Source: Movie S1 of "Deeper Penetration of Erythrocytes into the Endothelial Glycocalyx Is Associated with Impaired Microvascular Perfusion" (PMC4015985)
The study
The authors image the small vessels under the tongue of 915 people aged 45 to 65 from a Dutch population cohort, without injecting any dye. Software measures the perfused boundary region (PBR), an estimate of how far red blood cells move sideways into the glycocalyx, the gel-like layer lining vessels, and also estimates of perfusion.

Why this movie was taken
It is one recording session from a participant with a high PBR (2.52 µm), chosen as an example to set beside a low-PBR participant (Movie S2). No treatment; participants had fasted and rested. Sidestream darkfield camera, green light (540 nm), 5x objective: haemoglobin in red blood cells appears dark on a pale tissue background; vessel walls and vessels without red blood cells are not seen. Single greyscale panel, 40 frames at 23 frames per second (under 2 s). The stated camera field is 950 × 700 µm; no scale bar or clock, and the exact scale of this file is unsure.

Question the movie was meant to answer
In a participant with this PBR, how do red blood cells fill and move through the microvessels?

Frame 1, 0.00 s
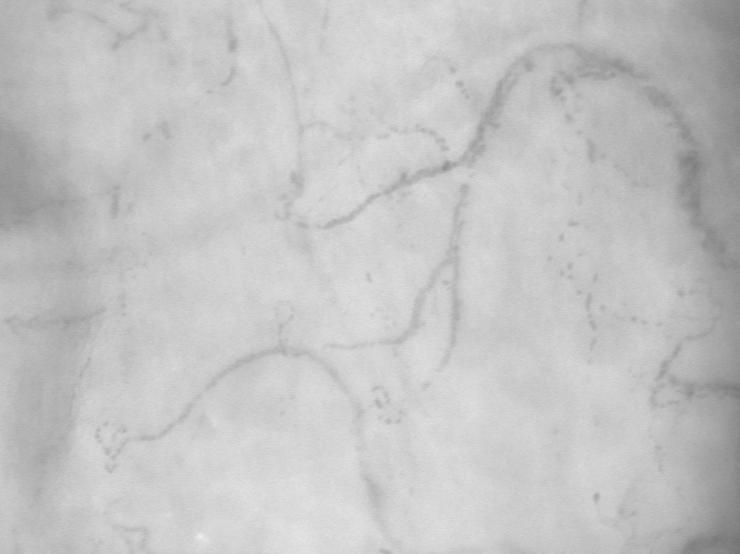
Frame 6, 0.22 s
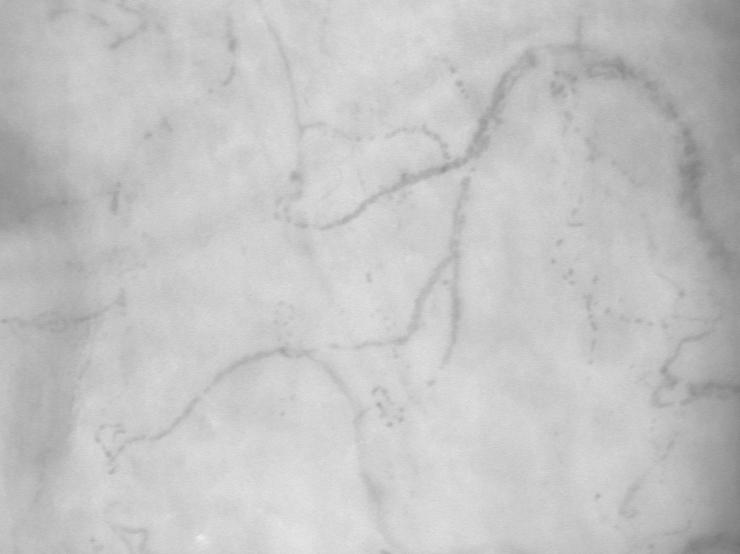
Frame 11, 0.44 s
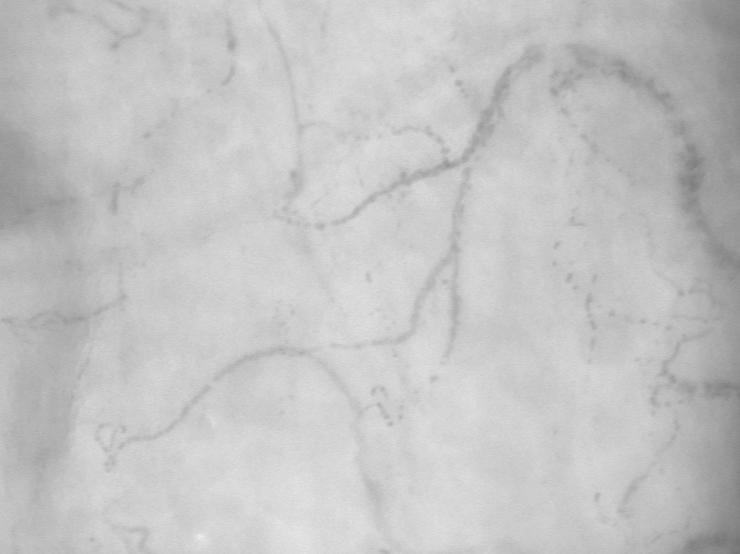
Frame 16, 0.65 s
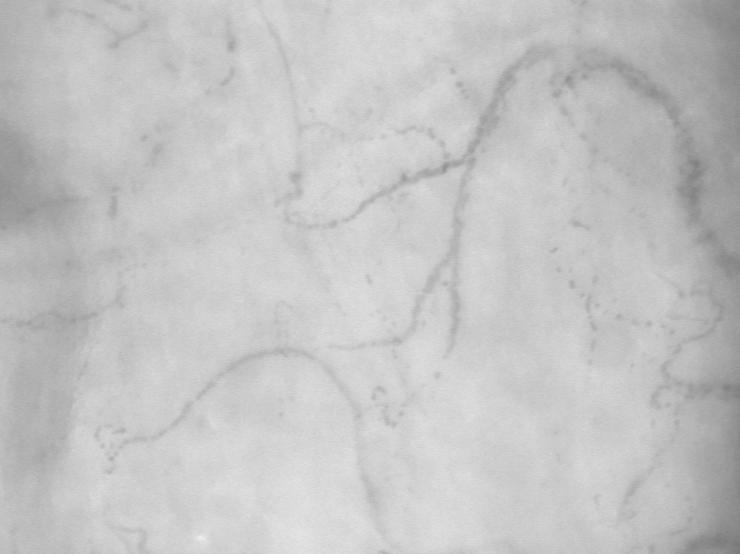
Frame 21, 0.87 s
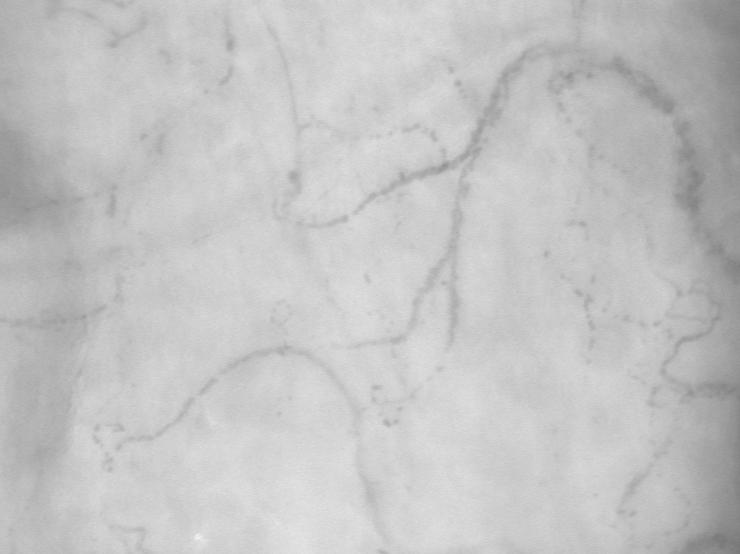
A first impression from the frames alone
A red-cell clump seems to linger at a capillary fork for about 1 s, then is drawn into one branch. From 0.00 to about 0.96 s a short dark dash stays at almost the same place at the top of the divided path, while cells below it move on and keep their order. At about 1.00-1.31 s it is replaced by a thin hook reaching into the neighbouring path. From 1.35 s there is a compact oblique train in that path and separate beads in the other. The notes describe cells being divided here but not the long residence. In models and in vitro networks, red cells can linger at the crest of a diverging fork and alter how cells are shared downstream, so this may be a dye-free human example. The release follows the local speed-up near 0.7 s, so rising shear may have freed it (inference). Alternatively, successive cells could pass through one short in-focus segment.

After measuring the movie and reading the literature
Red cells slow at a human capillary fork
At one tiny fork under a person's tongue, successive red blood cells (not one clump) slow down and often stretch across the split before moving into a branch, but most of this slowing is what dividing the flow would give anyway.

The evidence is against the headline. No single clump stays for a second: space-time plots and frame series show object A on the crest, then B arriving at frames 8-9 and taking its place. Measured against the arms, neither A nor B stays unusually long (0 of 2), and neither meets the strict speed rule used in hamsters (0 of 2, A narrowly).

The rest is real. After drift correction, motion maps show a feeder, a crest and two arms that rejoin. Of four objects or groups reaching the crest in 1.7 s, three straddle it: A, the later hook-shaped train, and a faint dash at the end. A's rear edge is still for frames 1-4 at every threshold while its front creeps right; its mid-point moves at about 0.6-0.7 of the speed of a left-arm cell. B spends about 0.43 s at the fork. The hook's left foot stays put for about eight frames while the left arm runs fast, but the trace is broken, so it may be more than one cell.

Is it lingering? The feeder runs at 3.6 px/frame and the arms at 0.95 and 1.6, so cells must slow when the flow divides. By the feeder-based rule both A and B linger (2 of 2; rule). By arm speed they do not. The best evidence for an extra hold is local: in frames 1-17 the right arm runs at 0.74 px/frame (0.49-0.99) just past the crest and 1.58 (1.23-1.99) further along. In frames 18-40 the difference is not resolved. A sharp bend in the left arm did not clearly slow the one cell tested. I put a crest-held cell at 0.45 and plain flow division with geometry at 0.45.

Release by rising shear is not supported, because A creeps from the start and B has joined it before the arms speed up near frames 17-19. The left arm got no dark cell for about a second, but one interval shows no cause.

The source paper calls the motion 'sluggish'; its figures and tables do not show this event. Lingering is known from microfluidics (PMC11480766) and hamsters (PMC13351919). What is left is one dye-free human example at one fork. Movie S2 cannot test it. Wall contact, cell number and mechanism remain untested; faster, longer recordings of slow forks are needed.

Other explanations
1. One clump lingering about 1 s, then released: refuted; B is seen arriving and taking A's place. Probability 0.03.
2. Flow division alone: feeder 3.59 against arms 0.95 + 1.58 px/frame; B's residence is about 1 by arm speed. For: tests 4 and 5. Against: the early near-crest dip and the still rear edge of A in frames 1-4. Probability 0.45 together with rival 3.
3. Bend, calibre or depth tilt near the crest: would give a constant dip; it is strong early and weak late, but intervals overlap late and the feeder's tilt is unknown. A bend elsewhere does not slow the one cell tested. About 0.15 of the 0.45.
4. Successive cells crossing one in-focus spot at neighbour speed: succession true; equal speed not (near-crest speed is half that further on, early), and the vessel is seen on all sides. Probability about 0.07.
5. Release by the speed-up near 0.7 s: not supported. A's front creeps at 0.8 px/frame from frame 1 (two clean thresholds) and B had joined it by frames 8-9; the arm speed-up begins at about frames 17-19. Probability 0.1.
6. Lingering diverted followers: the left arm received no dark cell from about frames 5 to 28: 1 interval, cause untested.

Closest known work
PMC11480766 (passages opened): rabbit red cells in a microfluidic fork. Same: cells stay at the apex before choosing a branch; relative residence time >2 against the parent vessel. Differs: wide channels, 378 cells, 395 fps; it also states that lingering cannot be read as simple deceleration, which our data do not rule out.
PMC13351919 (passages opened): nearest in vivo work, labelled cells in hamster skinfold arterioles. Same: slowing and residence at forks. Differs: animal, dye, many cells; our 2 measured objects fail its 30% speed rule.
PMC9680457 (simulated retinal arteriolar forks) and PMC6750893 (mouse brain forks): search openings only.
PMC9967909 (keyword search): sublingual videos; no fork or lingering text found.
Left as new: only a dye-free human sublingual example at 1 fork in 1 person; none was found in 9 searches.

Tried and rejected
Two other main-movie junctions, near (557,105) and (300,125): flow drains together or no division was resolved. Four S2 junctions: only plasma gaps and bulk texture. An automatic ridge tracker jumped between streaks for most feeder cells; only B's track was kept. Integrated darkness gave no usable cell count because focus differs between arms. My first estimate that A moved at half the left-arm speed used intensity centroids; edge mid-points give about 0.6-0.7 of it, so the claim was weakened. An earlier reading of A's rear as still for seven frames held at one threshold only; four frames hold at all.

